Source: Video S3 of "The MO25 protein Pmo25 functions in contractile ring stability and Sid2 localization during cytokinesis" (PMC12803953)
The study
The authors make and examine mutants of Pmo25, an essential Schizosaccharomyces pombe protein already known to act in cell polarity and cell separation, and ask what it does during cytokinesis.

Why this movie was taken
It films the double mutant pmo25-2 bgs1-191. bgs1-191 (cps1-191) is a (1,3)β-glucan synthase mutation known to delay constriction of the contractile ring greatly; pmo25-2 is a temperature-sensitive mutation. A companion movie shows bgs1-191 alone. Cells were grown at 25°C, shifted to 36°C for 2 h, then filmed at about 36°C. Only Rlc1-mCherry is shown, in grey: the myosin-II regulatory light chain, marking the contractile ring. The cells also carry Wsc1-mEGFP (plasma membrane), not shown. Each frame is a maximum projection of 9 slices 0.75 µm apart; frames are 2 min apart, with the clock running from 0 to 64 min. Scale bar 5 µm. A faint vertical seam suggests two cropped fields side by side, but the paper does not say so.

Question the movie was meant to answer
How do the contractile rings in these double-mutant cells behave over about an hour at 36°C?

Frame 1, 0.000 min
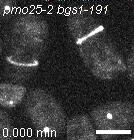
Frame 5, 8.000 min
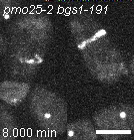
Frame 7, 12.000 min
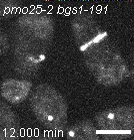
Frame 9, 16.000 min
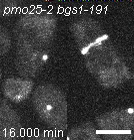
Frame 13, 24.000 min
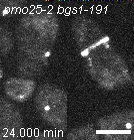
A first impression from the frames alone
Both rings end as a one-sided cortical clump rather than closing or arresting intact. Frames: the dim ring loses one edge by frame 5 and is a single edge spot by frame 9. The bright ring keeps its full width of about 4.5 µm through frame 18, fragments from frame 20, and is an edge clump by frame 31. Established: bgs1-191 (cps1-191) rings are usually described as very slow or arrested, and the companion bgs1-191 rings stayed near full width for 86 min. Inference: during a long wait without constriction, pmo25-2 may expose a defect in ring anchoring or in filament cohesion. Two rings of unknown age cannot give a frequency.

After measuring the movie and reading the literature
Weakened division rings collapse onto one side
In yeast cells impaired in both Pmo25 and a wall-building enzyme, 2 of 2 filmed division rings lost one side and ended as a clump at one edge of the cell, while 3 of 3 measured rings in cells impaired only in the enzyme stayed full-sized for 86 minutes; the paper already reports and counts such collapses.

The contractile ring of a fission yeast cell normally closes evenly while a septum grows behind it. In bgs1-191 cells the ring forms but barely constricts. The movie asks what happens to such waiting rings when Pmo25 is also impaired.

The tests that would settle the cause could not be run: there is no membrane channel, ring age is unknown, and depth is projected away. My search for a septum in the cytoplasm signal was inconclusive.

The observation holds in 2 of 2 rings. The dim left ring spans about 4.6 µm, loses its left side from frame 4, and is a 0.9 µm spot by frame 10. Its signal falls by some 61-68%, overstated because the spot is saturated, and is undetected from frame 19. The bright right ring keeps about 4.5 µm through frame 18, frays, and ends as a clump at the left edge. The reader missed that it frayed first on the left, regained signal there, and then lost the right side within about 6 min.

In the bgs1-191 film, 3 of 3 rings keep their width and intensity for 86 min, with left-right asymmetry within about ±0.3; the mutant ring ends near -0.95. That film is burned-in 'WT' but matches the bgs1-191 row of Figure 1D. Before collapse, the mutant ring's swings were hardly larger than control, so I claim no special precursor. Bleaching was not cleanly measured, but would not remove one side first.

The simplest reading is collapse: the ring opens or loses its hold at one place, and the free part is drawn toward the rest while disassembling. The loss and gathering are seen; the opening, the hold on the cortex, and the choice between anchoring, cohesion and a failed checkpoint or SIN maintenance are untested. The authors raise the last two themselves.

The source paper already makes the main point: disrupted rings were 0 of 64 in bgs1-191 and about 55% of 16 in the double mutant, and Figure 1D shows a ring shrinking to an edge spot and vanishing. It does not describe the one-sided course in the passages read. Related published behaviour includes fragmented or sliding cps1-191 rings, unravelling in sbg1Δ, stress-induced collapse, and isolated rings whose severed segments merge with the anchored part. Other pmo25 films show breakdown in mixed shapes.

What is left as new is the change of side, in one ring. Scoring it in all 16 rings with the existing Wsc1 channel would test it.

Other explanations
1. Off-centre constriction with real membrane ingression (about 8%). For: the left ring shortens fairly smoothly to an edge spot. Against: the right ring frays, regains, then loses the other side, with strands outside the ring plane; bgs1-191 alone barely constricts. Not excluded without Wsc1-mEGFP.
2. Normal late disassembly (about 2%). Against: starts from full width; controls remain.
3. Lost checkpoint or SIN maintenance of delayed rings. Raised by the authors. A rival for the molecular cause, not for the collapse; not separable here.
4. Runaway myosin aggregation. For: final one-sided clump. Against: pre-collapse swings are hardly above control; no turnover data; one ring.
5. Drift, repeated frames, bleaching. Width loss exceeds drift and there are no repeated frames; bleaching not cleanly measured, but cannot give one-sided loss. Focus: 9-slice projection makes it unlikely; not tested.
6. Different ring age in the two strains: not excluded.

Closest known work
Nearest: PMC12803953 (source, opened): same strain and experiment, collapse counted and pictured. Left as new: only the course, that is, the side that frays first need not be the side that is lost (1 of 2 rings).
PMC12132425 (preprint, opened): same result in near-identical words.
PMC9618044 (opened): S. japonicus cell ghosts without turnover; segments detach and sever, and their myosin puncta merge with the anchored segment. Same form; differs in isolated rings, species and cause.
PMC4489101 (opened): cps1-191 rings slide, and fragment with Rlc1 strands during septation at 37°C with sorbitol; loss of Pxl1 with Bgs1 depletion gives ring disassembly, read as lost anchorage. Differs in partner gene. Note that it shows cps1-191 alone can have ring defects under other conditions.
PMC5066963 (opened): sbg1Δ rings unravel, slide and dismantle.
PMC3419747 (opened): ring collapse under osmotic stress, stronger in cps1-191; different trigger.
PMC5077295 (abstract only): ring bundles expelled during constriction; resembles the shed strands.

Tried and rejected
Fixed-box spans suggested that control rings shrink: drift out of the box; linked tracking gave constant spans. Septum as a dark line after collapse: inconclusive, no positive control. First frayed side predicts the side lost: failed in 1 of 2 rings. Growing swings before collapse as a distinct precursor: SD 0.11-0.14 against 0.04-0.10 in controls, too close to claim. Always one-sided in pmo25 mutants: dropped, as mmc2 and mmc6 show keyholes, arcs, gaps and scattered nodes as well. Bleaching from fixed cytoplasm boxes: two boxes disagree.

